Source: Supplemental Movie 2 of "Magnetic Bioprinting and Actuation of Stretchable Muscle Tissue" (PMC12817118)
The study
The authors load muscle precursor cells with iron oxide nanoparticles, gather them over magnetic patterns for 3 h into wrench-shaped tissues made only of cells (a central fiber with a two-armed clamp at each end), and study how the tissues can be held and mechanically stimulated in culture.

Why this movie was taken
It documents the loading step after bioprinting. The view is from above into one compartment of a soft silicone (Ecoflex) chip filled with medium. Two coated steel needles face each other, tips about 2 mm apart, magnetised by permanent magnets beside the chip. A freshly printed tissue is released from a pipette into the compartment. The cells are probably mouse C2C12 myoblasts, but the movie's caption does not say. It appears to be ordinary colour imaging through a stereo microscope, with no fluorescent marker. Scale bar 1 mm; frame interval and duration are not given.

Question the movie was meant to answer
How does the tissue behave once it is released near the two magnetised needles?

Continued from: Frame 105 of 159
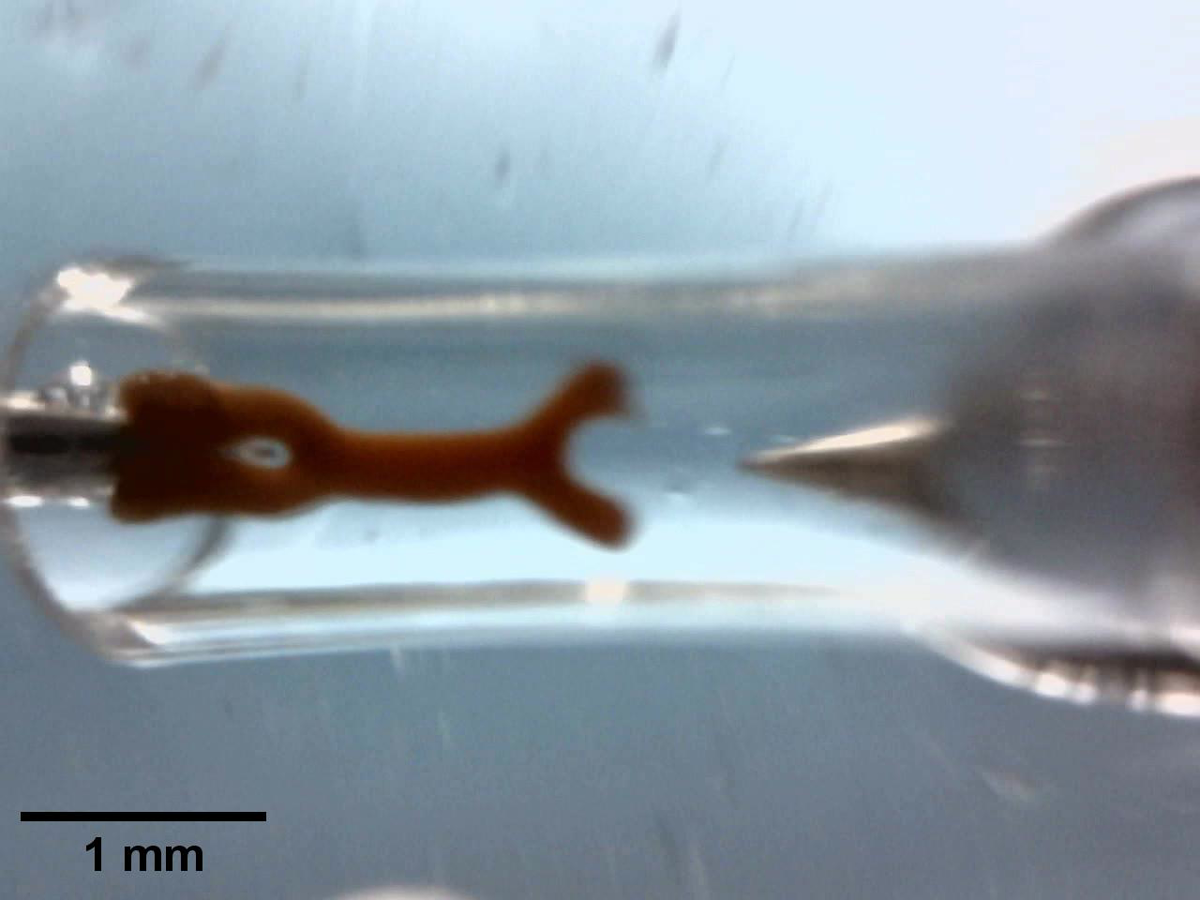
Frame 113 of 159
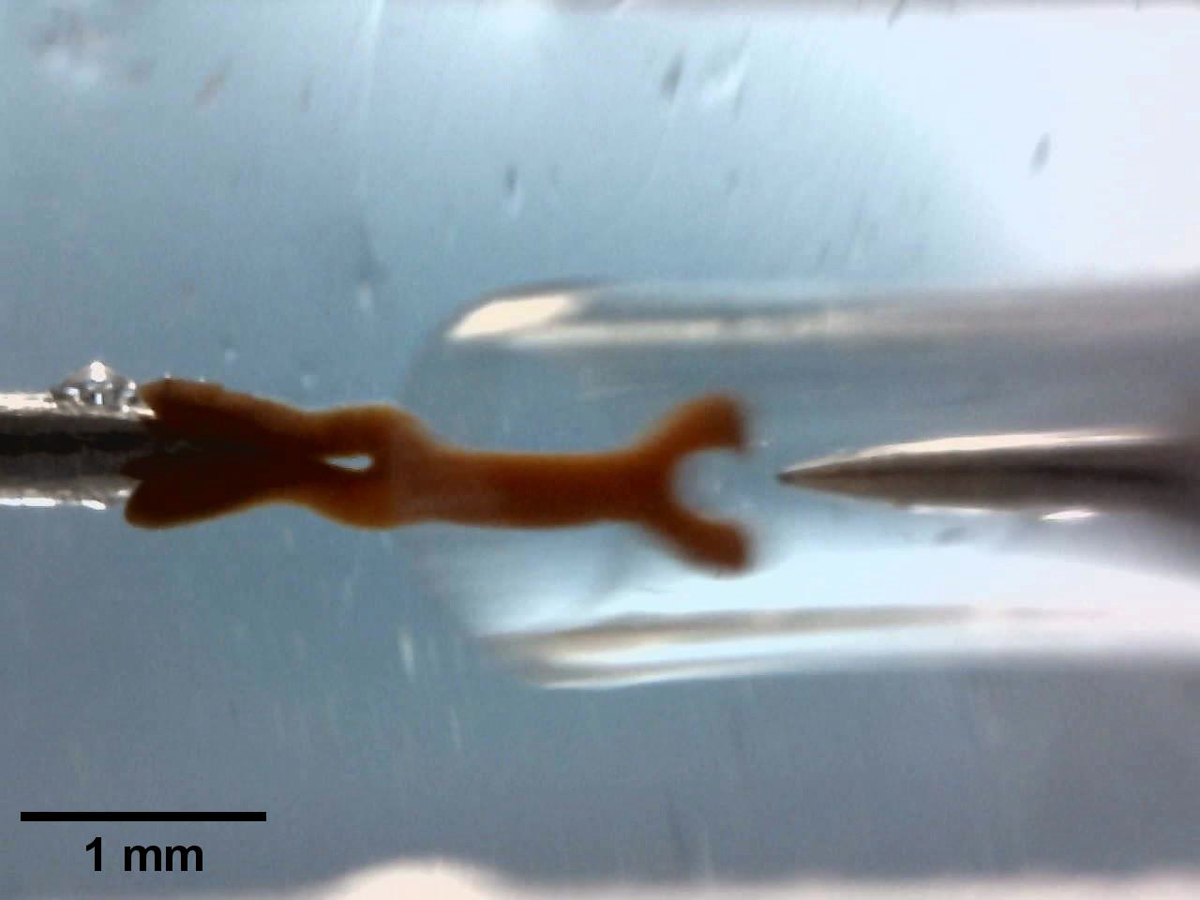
The front clamp holds the tissue on its needle as the pipette is pulled away. The mouth withdraws about 1.7 mm, mostly in the last three frames, yet the arms keep almost the same place on the shaft, beside the attached bubble. Their grip no longer needs the bore around them, which strengthens magnetic capture of the cells' iron, although surface contact may help.

The rear clamp meanwhile advances about 0.3 mm relative to the opposite tip, leaving only about 0.15 mm, with its arms open around the needle's axis. It has not seated. The tissue looks longer, about 2.5 instead of 2.1 mm, chiefly in the gripped clamp. Drag from the retreating pipette, perhaps aided by the opposite needle's pull, could stretch young, viscoelastic cell contacts this way. The changing liquid surface probably exaggerates it, but the needles' apparent spacing changes far less.

The pale fiber segment lies under the pipette rim, so it does not indicate cell loss; no tear is visible.

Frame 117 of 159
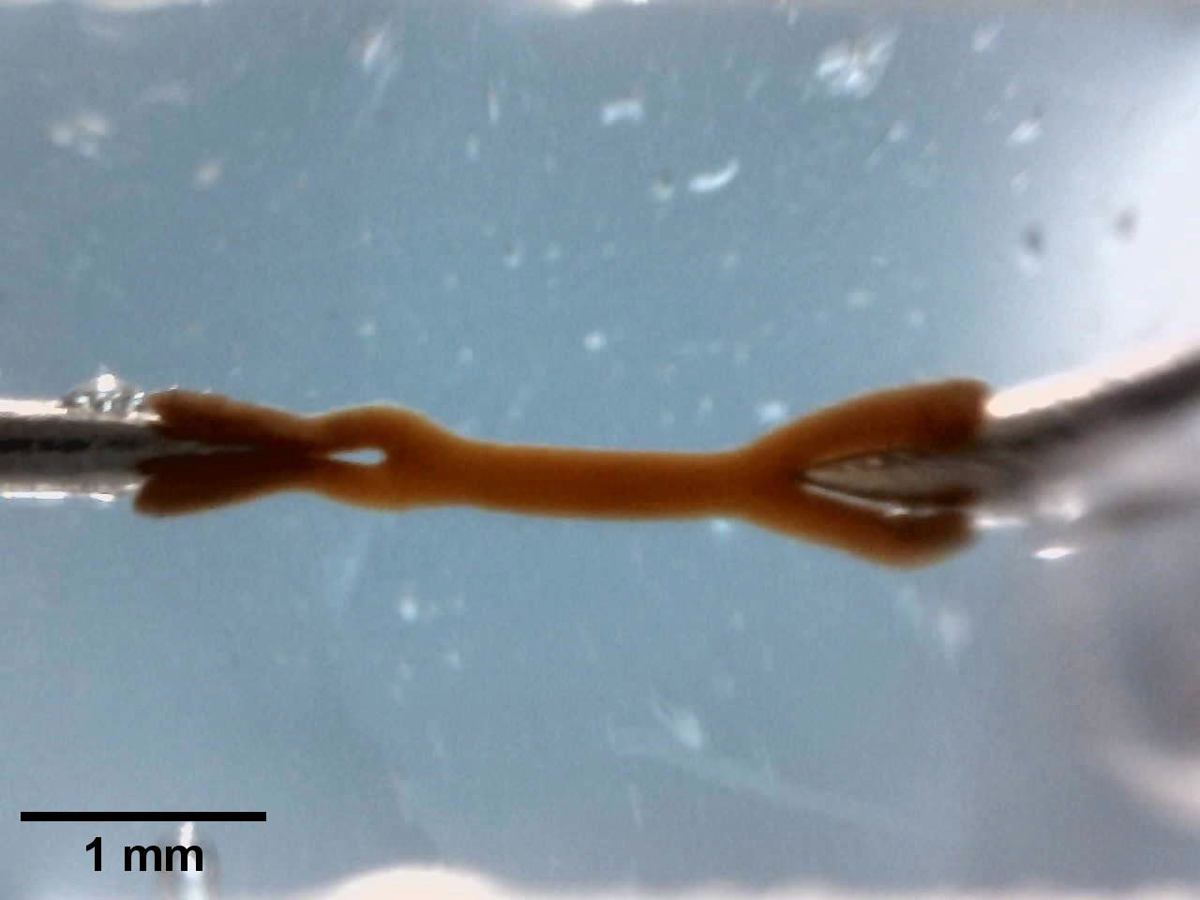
The second clamp now seats on the opposite needle, so the tissue spans the gap, anchored at both ends. Its arms first advance to straddle the tip, pause for about a frame, then run roughly 0.7 mm farther along the shaft within one frame, as the pipette mouth clears them. Magnetic pull on the cells' iron explains the arms ending on either side of the needle, although drag from the withdrawing pipette probably helped launch the move.

The front clamp slips by less than 0.1 mm, so the tissue lengthens in view from about 2.5 to 3.5 mm. The fiber looks longer and slightly thinner, as expected if young contacts yield and cells rearrange under passive load. Part of the gain may be apparent: the pipette's mouth shows as an open ellipse, so the bore was probably tilted and foreshortened the rear of the tissue until it was freed. The rear arms, where much of the gain lies, are also most exposed to distortion by the pipette and liquid surface. The roughly 2 mm tip spacing suggests little distortion across the gap itself.

No tear is visible, so cell-cell adhesion withstands this pull. The straight fiber suggests tension imposed by its anchors, too fast for myoblast contraction.

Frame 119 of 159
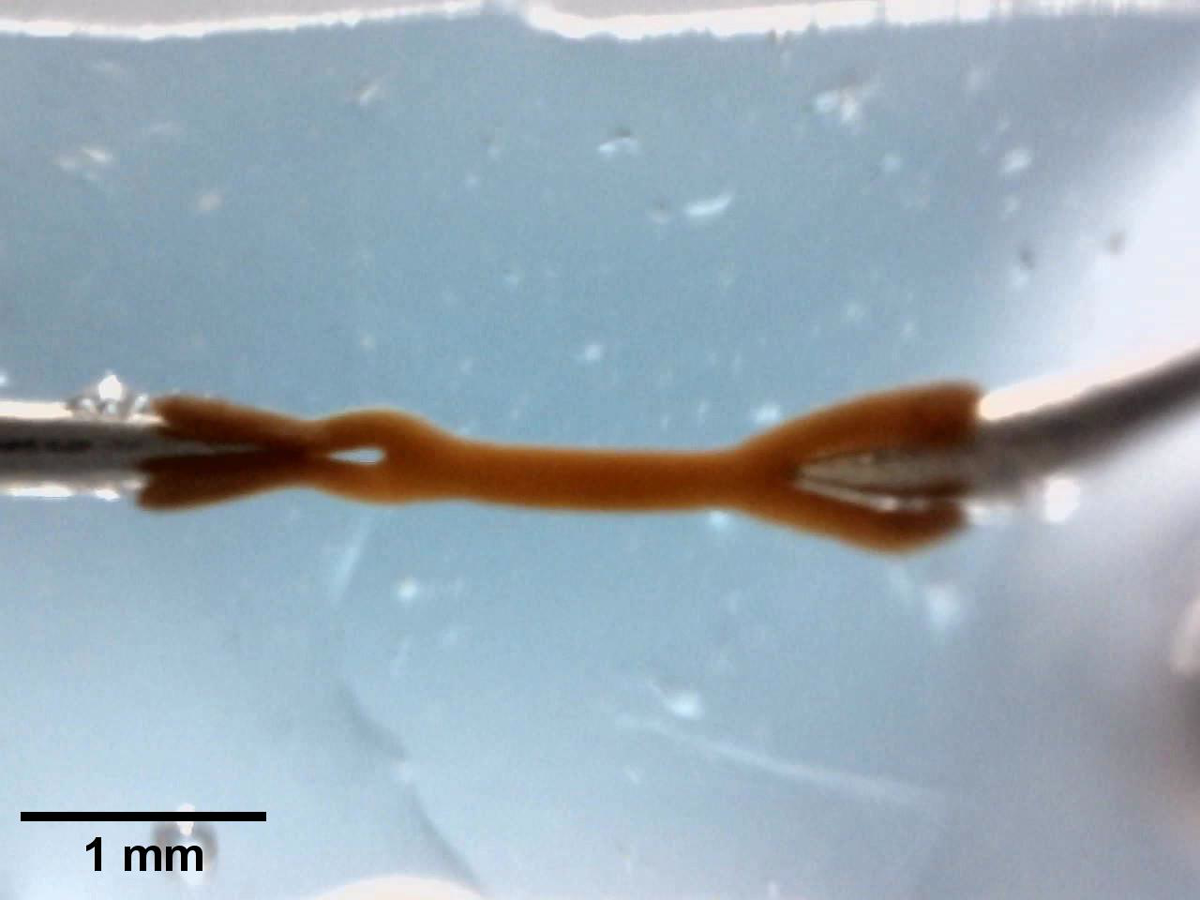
The tissue holds its seat on both needles with no visible slip, so the two anchors now support it without the pipette. The arms stay beside their shafts while the pipette clears the gap, and the tissue keeps its length of about 3.4–3.5 mm. Continued magnetic pull on the cells' iron, probably aided by surface contact, explains this hold better than drag, which should have faded.

The tissue does not visibly spring back, and the rear arms remain as long as before. This strengthens the view that much of the earlier extension was real. A steady magnetic load could hold the tissue stretched, and cell contacts may also have begun to yield, but two frames cannot separate these.

The fiber and both clamps look up to about 10% narrower, but debris shifts as the liquid surface settles, so refraction is likelier than contraction. The fiber stays continuous and straight, so cell-cell adhesion is bearing the load without visible tearing.

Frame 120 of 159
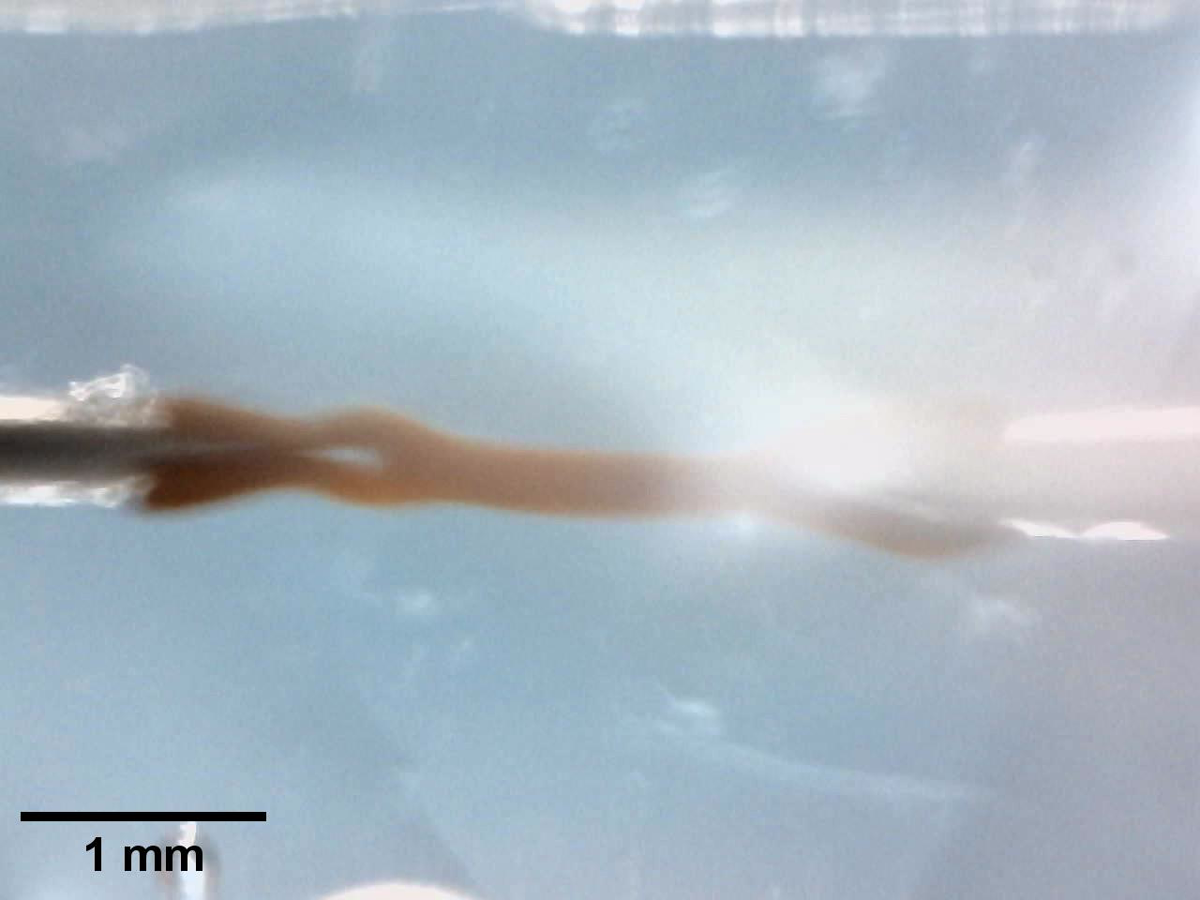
The tissue most likely keeps its seat on both needles, with no new cell response visible in this single frame. The front arms stay at the same place on their shaft beside the bubble, and the fiber remains straight, continuous and about as wide as before. The slight narrowing at frame 119 therefore does not progress, which further weakens contraction as an explanation.

The second clamp fades under a bright haze, but it has probably not lost cells or let go. Its lower arm still runs along the needle, and a faint ghost marks the upper one. Both arms seem to end about 0.1 mm farther along the shaft, but that needle's apparent bend also disappears at the same moment. The liquid surface and glare have probably changed as the pipette leaves, so I would not read this as further stretching or slip. The hold at this end needs a clearer view to confirm.

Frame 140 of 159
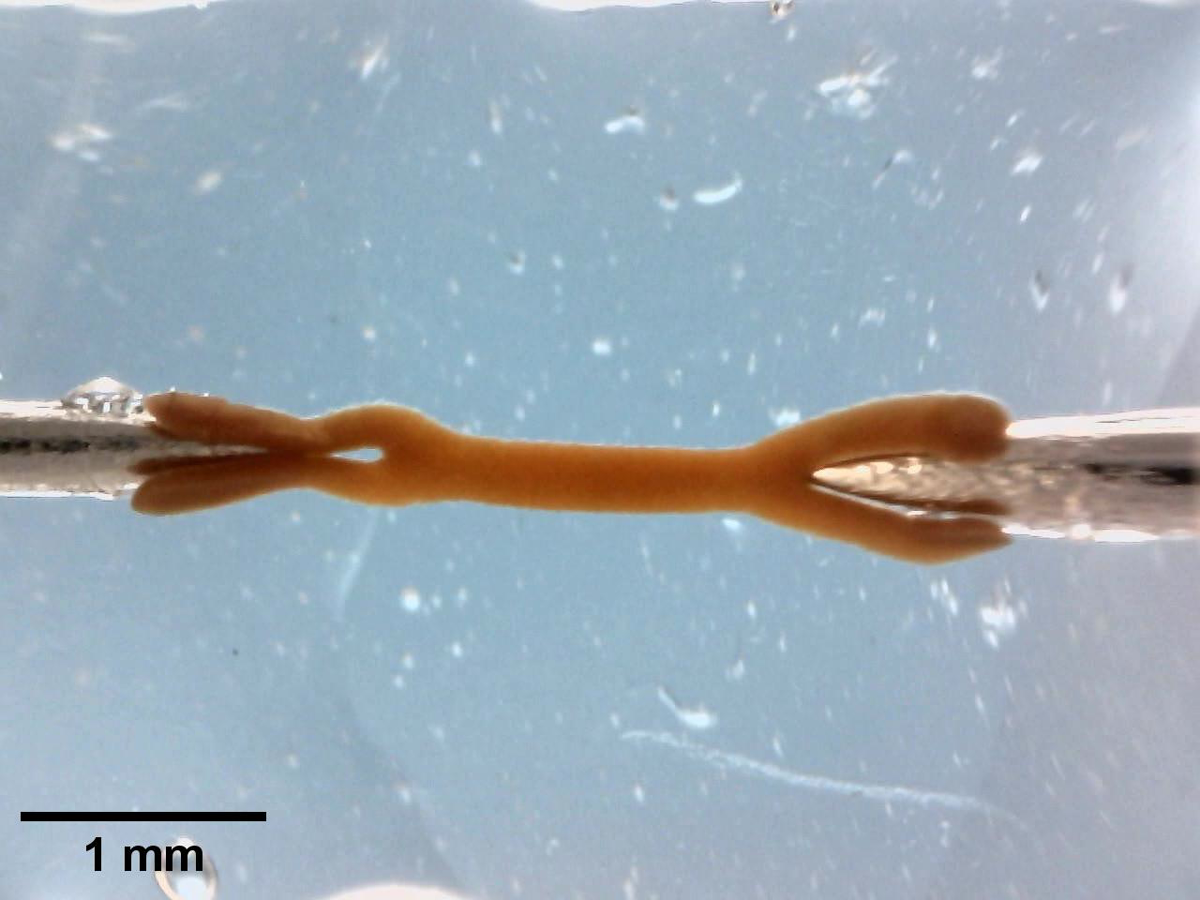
The tissue is now at rest, suspended between both needles with no pipette to support it, and the clearer view confirms that the second clamp never let go. Its two arms straddle the shaft with the needle tip at their fork, and the end of one arm looks rounded and thicker, probably folded onto the metal. The front clamp stays pinched around its needle.

From the moment the view clears, neither clamp creeps and the fiber neither thins nor bows. Magnetic pull on the cells' iron, with contact against the needles, therefore probably balances the tissue's own elastic and surface tension.

The tissue still measures about 3.6 mm, against 2.5 mm before the second clamp seated. The lasting length shows that the extension was not a passing distortion as the pipette left, but the earlier value was read with the rear still inside a probably tilted bore, so the true stretch may be smaller. The fiber, about 0.27 mm wide, is smooth and unbroken, showing that young cell-cell contacts hold this load. The narrowing at frame 119 was probably optical. The precursor cells show no visible contraction, and alignment or fusion cannot be judged here.

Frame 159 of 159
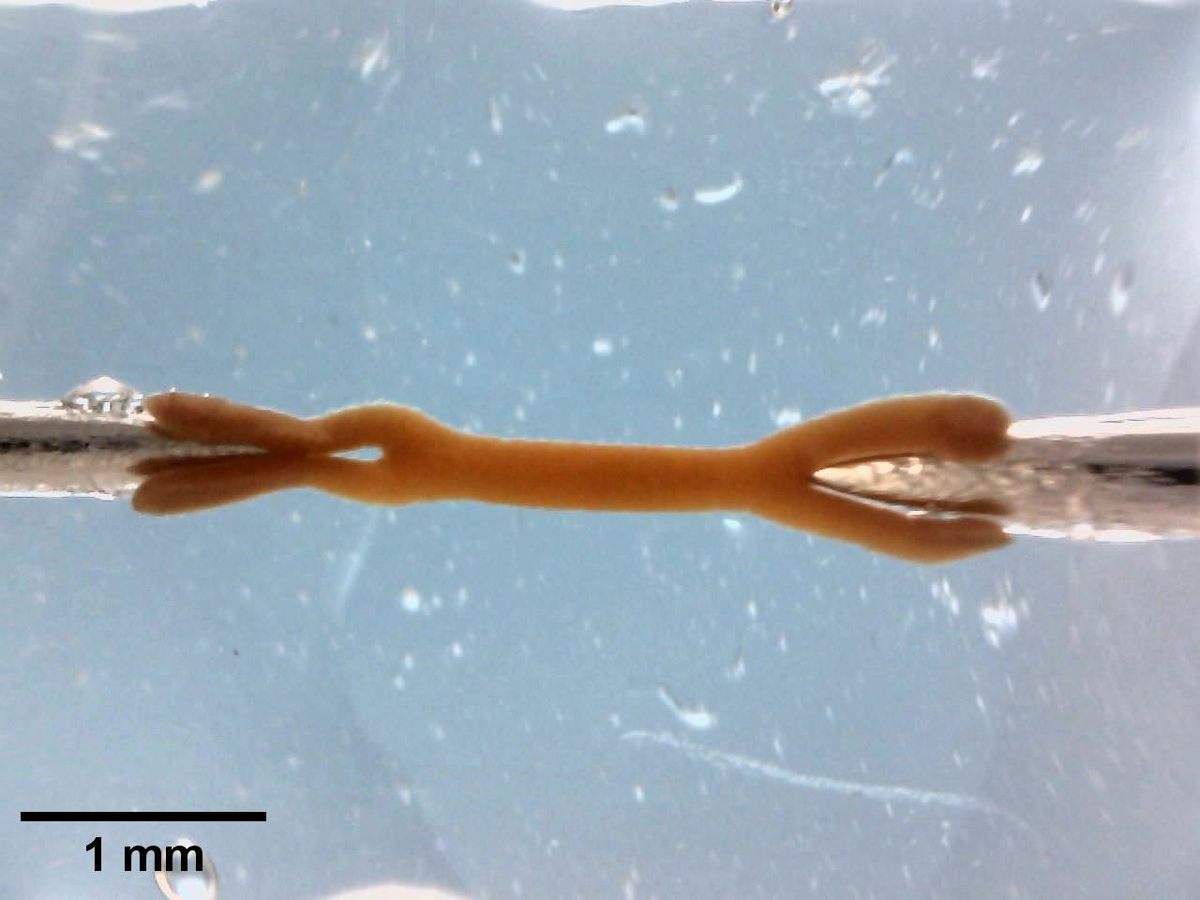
The tissue does not visibly change over these last 19 frames. It stays suspended between the two needles, about 3.6 mm long, with its fiber still about 0.28 mm wide and straight. Neither clamp slips: the front arms stay pinched around their shaft beside the bubble, and the rear arms still straddle theirs with the tip at the fork.

This supports a force balance, with magnetic pull on the cells' iron and contact with the metal holding the ends against the tissue's elastic and surface tension. Without creep or thinning, any yielding of cell-cell contacts has stopped or is too slow to see here, though the unknown frame interval limits that claim.

The movie's answer is that the released tissue is captured one clamp at a time, stretches as the second seats, and then holds without visible tearing. Whether these anchors later guide myoblast alignment, fusion or contraction would need longer culture; nothing here shows it.

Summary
The tissue is made of muscle precursor cells, probably C2C12 myoblasts, whose internalised iron oxide lets field gradients at the needle tips pull on it. Young cell-cell adhesions probably carry the load between cells; in magnetically moulded C2C12 spheroids, weakening calcium-dependent adhesion lowers stiffness and surface tension more than fivefold (PMC9754632). The frame interval is unknown, so times are frame numbers.

The tissue is probably first glimpsed deep in the pipette at frame 36, returns at about frame 40 and is recognisable as a clamp by frame 45. Until about frame 73 pipette handling, outflow and optical distortion dominate, and an apparent stall at the opposite needle (frame 64) is not capture. By frame 85 the tissue advances independently. At about frames 91–96 the front clamp passes its tip and folds around the shaft, and it keeps its place as the pipette shifts (frame 105) and then withdraws (frame 113). By frame 117 the second clamp slides along the other shaft and the tissue's visible length goes from about 2.5 to 3.5 mm. From frame 140 to 159 it stays at about 3.6 mm, straight and untorn. This suggests that magnetic pull and contact balance tissue tension. No active contraction is visible.

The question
Once released, the tissue is captured one clamp at a time, spans the gap and probably stretches as the second clamp seats, and remains suspended without visible tearing. The movie answers this clearly for behaviour: frames 85–105 show approach and first capture, 113–117 hold and second seating, and 140–159 stable suspension.

It answers only partly for cause. Inward folding of the front arms, their hold while the pipette draws back, and the placing of the second clamp's arms on either side of its shaft favour magnetic attraction, but outflow, pipette movement, drag and surface contact probably contribute. There is no unmagnetised or unloaded control here, force is not measured, and holding time is unknown. The pipette also aligned the tissue, so self-orientation by the magnets is not demonstrated. In a companion movie of the same paper, a tissue held in a similar way stays attached while it is drawn longer between its needles, which supports firm anchoring but again does not separate magnetism from adhesion.

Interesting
1. Extension is uneven. Between frames 113 and 159 the rear arms go from roughly 0.4 to 1.1 mm, while the fiber, about twice as long to begin with, gains about 0.4 mm. Arms in direct contact with the needle may take most of the strain, although foreshortening in a tilted bore or unfolding could contribute. Confidence is moderate to low; side-view imaging and tracking of labelled cells would test it.

2. The tissue neither recoils nor creeps visibly from frame 140. Cell contacts may have rearranged, or the magnets may simply hold an elastic stretch. Confidence in the steady length is high, in the mechanism low. Removing the magnets and measuring recoil, with and without blebbistatin or cadherin blocking, would separate these.

3. The front arms press together near the tip, leaving a small opening that probably lies just beyond it, whereas the rear arms straddle their shaft. The touching arms might fuse into a loop, giving unequal anchors and perhaps uneven myoblast alignment. Confidence is high for the asymmetry, speculative for its outcome. Cadherin and actin staining after several days, plus pull-off tests, would show this.

